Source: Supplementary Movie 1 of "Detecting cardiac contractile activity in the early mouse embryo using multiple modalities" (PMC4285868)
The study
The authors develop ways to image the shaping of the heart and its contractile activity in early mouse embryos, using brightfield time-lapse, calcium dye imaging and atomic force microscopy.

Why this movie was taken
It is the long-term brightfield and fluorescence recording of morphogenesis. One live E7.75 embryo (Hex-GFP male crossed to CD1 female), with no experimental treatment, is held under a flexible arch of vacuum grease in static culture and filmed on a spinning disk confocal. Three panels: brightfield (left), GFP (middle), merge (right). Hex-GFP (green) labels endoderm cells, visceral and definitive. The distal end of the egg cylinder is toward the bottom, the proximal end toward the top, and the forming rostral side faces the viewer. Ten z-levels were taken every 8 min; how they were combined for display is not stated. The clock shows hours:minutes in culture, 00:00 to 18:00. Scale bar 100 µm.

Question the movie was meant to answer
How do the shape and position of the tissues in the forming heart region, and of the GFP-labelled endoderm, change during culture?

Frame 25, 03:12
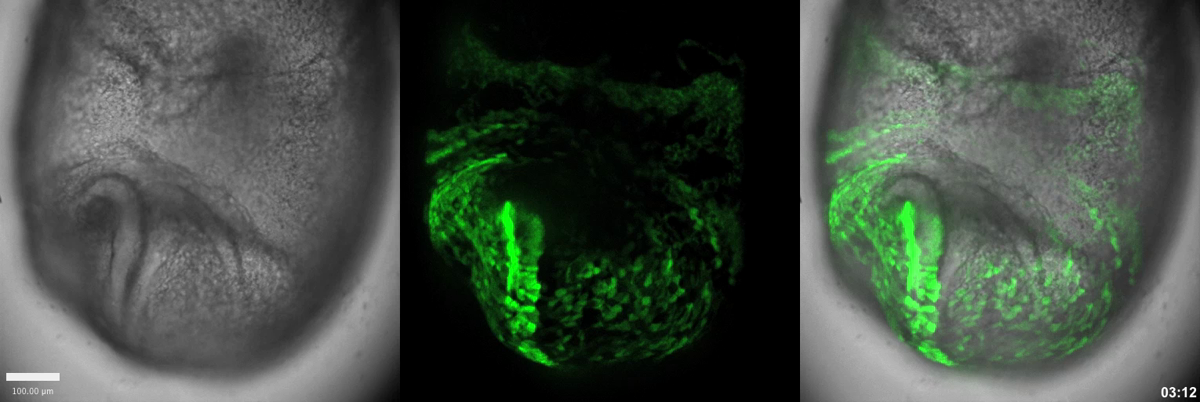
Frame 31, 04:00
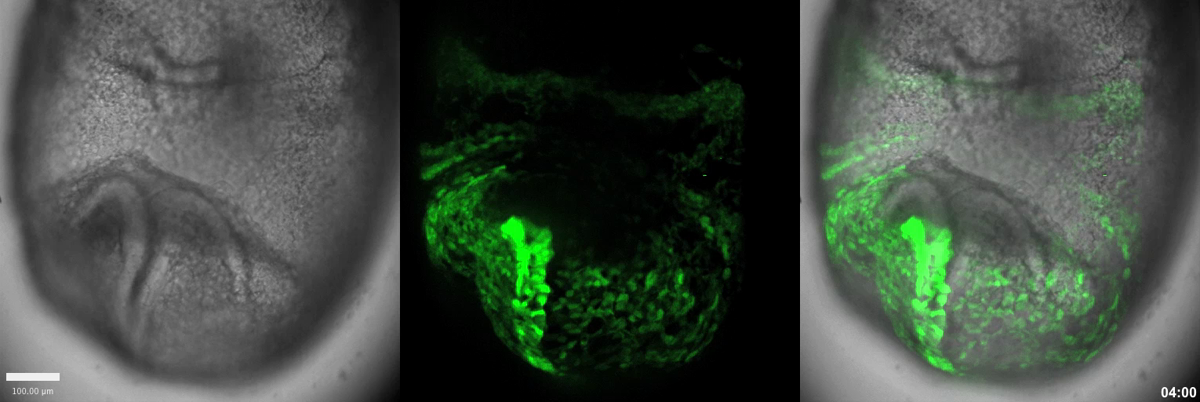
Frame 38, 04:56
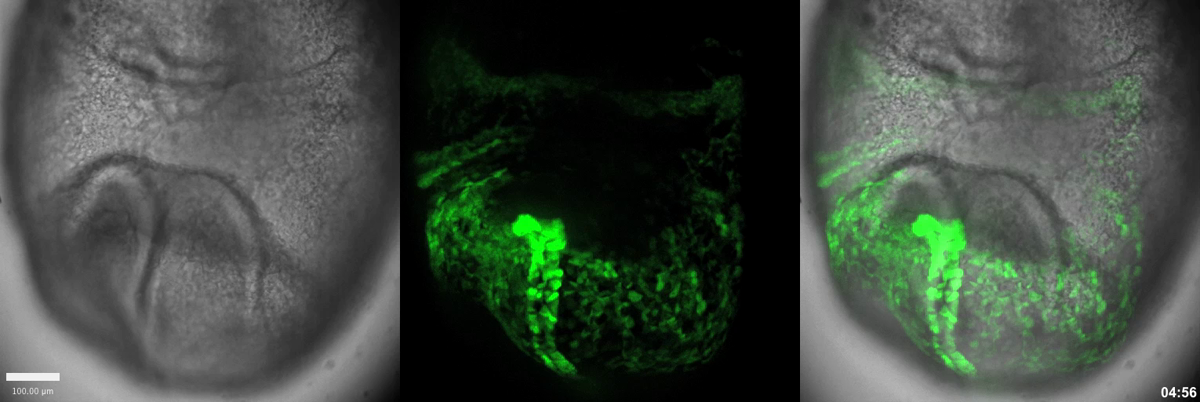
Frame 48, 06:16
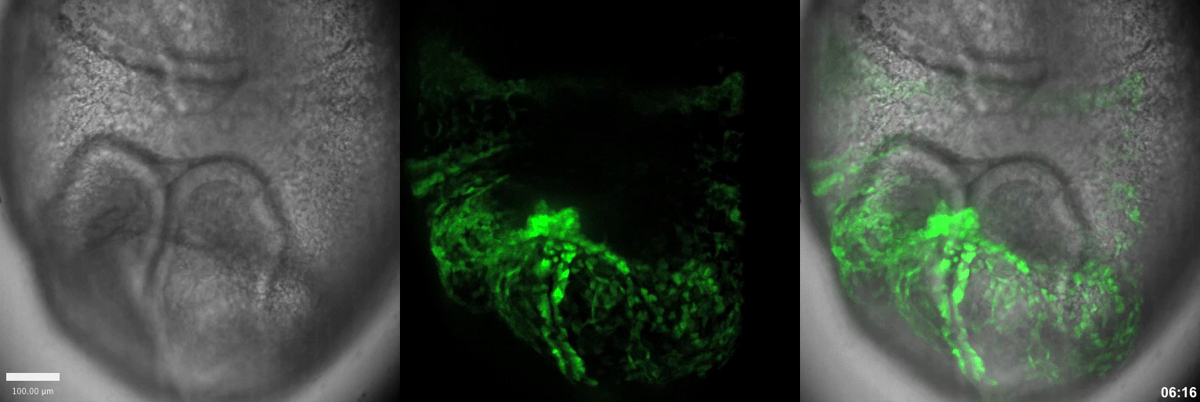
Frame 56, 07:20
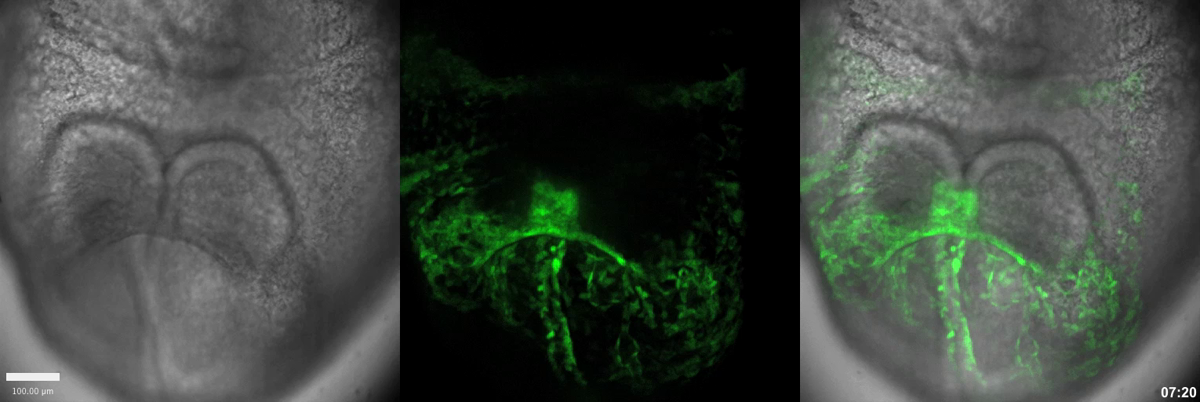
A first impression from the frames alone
Axial rows slide rostrally beneath a nearly stationary foregut lip. Seen: midline strip cells move proximally by more than 100 µm in total from 04:00 to 07:20, while the cap, lip apex and flanking cells move little. Movement is greatest at the midline and fades to each side, so whole-embryo drift or simple tilt does not explain it. Established: foregut formation is usually described as ventral folding with caudal movement of the portal. Inference: in this phase the pocket may gain length mainly by rostral extension of the axis and head, with the lip as a near-fixed edge. Rotation in depth during head-fold elevation could turn part of an inward movement into apparent sliding.

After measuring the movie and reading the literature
Midline tissue moves headward under a still lip
In one cultured mouse embryo, a broad strip of midline tissue moved about 110 µm headward in the image, with cells disappearing at the rim of the new foregut pocket, while tissue to either side did not move headward.

As the mouse head folds rise, endoderm on the front of the embryo folds into the foregut pocket. The claim was that midline Hex-GFP cells slide headward beneath a nearly fixed rim. What could not be tested comes first: there is no z information, no second embryo, and none of 24 medial points could be followed after reaching the rim.

The relative movement is real in projection. From 04:00 to 07:20, 8 of 8 tracked midline points moved more than 40 µm proximally (mean 113), against 0 of 20 on the right flank and 0 of 15 on the left. The same tracker reported common motion earlier, when the whole embryo was drifting. In frames 46-56 the midline rim stays within about 3 pixels on the band average while midline cells advance another 65 µm; taken column by column, only 2 of 6 columns gave a clean rim. Individual bright cells disappear at the rim. Drift is excluded, and a rigid rotating ellipsoid predicts too little at the midline and too much at the flank.

Several details change. The moving tissue is a broad medial band, not two rows: 10 of 10 points beside them moved too. It is not a sliding unit, since the distal end barely moves. The cap is not still: its top rises 44-50 µm in frames 46-56 at four thresholds. The rim cannot be followed from 04:00; it sharpens near frames 44-48. Against a simple story, the motion begins as global drift stops near frame 30, and the rim drops in a step at frames 56-58, more than the field does.

The best explanation, inferred, is that the growing, lifting head carries the medial plate forward behind the ventral fold. Brightfield fold tops advance at a similar pace, about 60 against 79 µm in frames 43-56. Local rotation in depth fits the distal gradient and may be a large part.

The source paper describes rostral folding and diverticulum formation in this embryo, and Figure 1 shows it, without tracking in what I read; Figure 2 and Supplementary Figure 1 do not address it. Mouse fate maps already place midline endoderm in the dorsal gut, so the route is expected. What is left as new is the timing in one embryo: headward advance first, rim retreat after. Older chick work and Madabhushi and Lacy were not readable.

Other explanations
1. Whole-embryo drift: excluded for the relative motion; right flank and yolk sac nearly still while the midline moves. <3%.

2. Rigid whole-embryo rotation: a rotating half-ellipsoid with translation explains 44% of variance and predicts -48 µm at the midline (seen -113) and -29 on the right flank (seen -2). Some parameters sat at their bounds and a single smooth surface was assumed, so depth differences between lip and rows are not covered. About 7% as sole cause.

3. Local rotation of the head/medial plate in depth about a distal hinge: fits the -9 to -126 µm gradient along the strip. It would still move medial tissue relative to the lip, but projected pocket length would overstate true lengthening. About 25% as main cause; not testable without z.

4. Active migration or convergent extension of the Hex-high rows themselves: disfavoured, since 10 of 10 neighbouring points also move. About 5%.

5. Cells rolling around the fold edge instead of passing behind it: not separable without z. Some cells right of the midline do approach the lip (x 195, y 283 moves -47 µm).

6. Grease restraint or refocus setting the timing (onset near frame 30, step at 56-58): cannot be excluded; concerns timing more than the relative motion.

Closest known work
Nearest opened: PMC4285868 (source, passages and figures): the same embryo; rostral folding and foregut diverticulum described qualitatively. Left as new: measured medial-versus-lateral movement and which edge moves in frames 46-56.

PMC3398925 (opened in passages): mouse DiI fate map; says foregut tube formation occurs rostral to caudal and cites earlier maps that dorsal gut tube comes from endoderm near the notochord. Same: midline endoderm ends inside the dorsal foregut. Differs: start-to-end labels at 2-11 somites, no continuous movement.

PMC5450328 (opened in passages): Hex-tdTomato reporter strong in axial mesendoderm at E7.5, later in midline and foregut diverticulum. Same: likely identity of the rows. Differs: its live imaging is of AVE migration.

PMC4216468 (opened in passages): review; loss of Bmp2 in visceral endoderm leaves the heart rostral to the brain and removes the foregut diverticulum. Same process; genetics, no kinematics.

PMC9941168 (opened in passages): later rat foregut; not a match.

PMC3386144 (Madabhushi and Lacy 2011): tried, not in the open collection.

From memory, untested leads: Stalsberg and DeHaan 1968 (chick), Franklin 2008 (mouse gut portals), Hosseini 2017 (foregut mechanics); any of these may already hold the idea.

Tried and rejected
- Whole-embryo drift and a rigid rotating ellipsoid: tested, do not give the pattern.
- Tracker bias: the early window is reported as common motion, as it should be.
- Repeated frames: none, every consecutive pair differs.
- Row-specific migration: rejected, neighbours move too.
- Following points behind the lip: failed, 0 of 24.
- Column-wise lip detection at columns 145-175 in frames 46-56: unreliable, locks on cap or row cells. Frames 44-45 of the band detector (262, 258 px) had not locked and were discarded.
- Cap-top values after about frame 76: discarded, the threshold jumps by more than 30 px.
- Brightfield fold-top columns that jump to the search limit: ignored.
- Ten searches found no readable paper with this kinematic comparison; classical chick work was not found in the open collection, so absence is weak evidence.

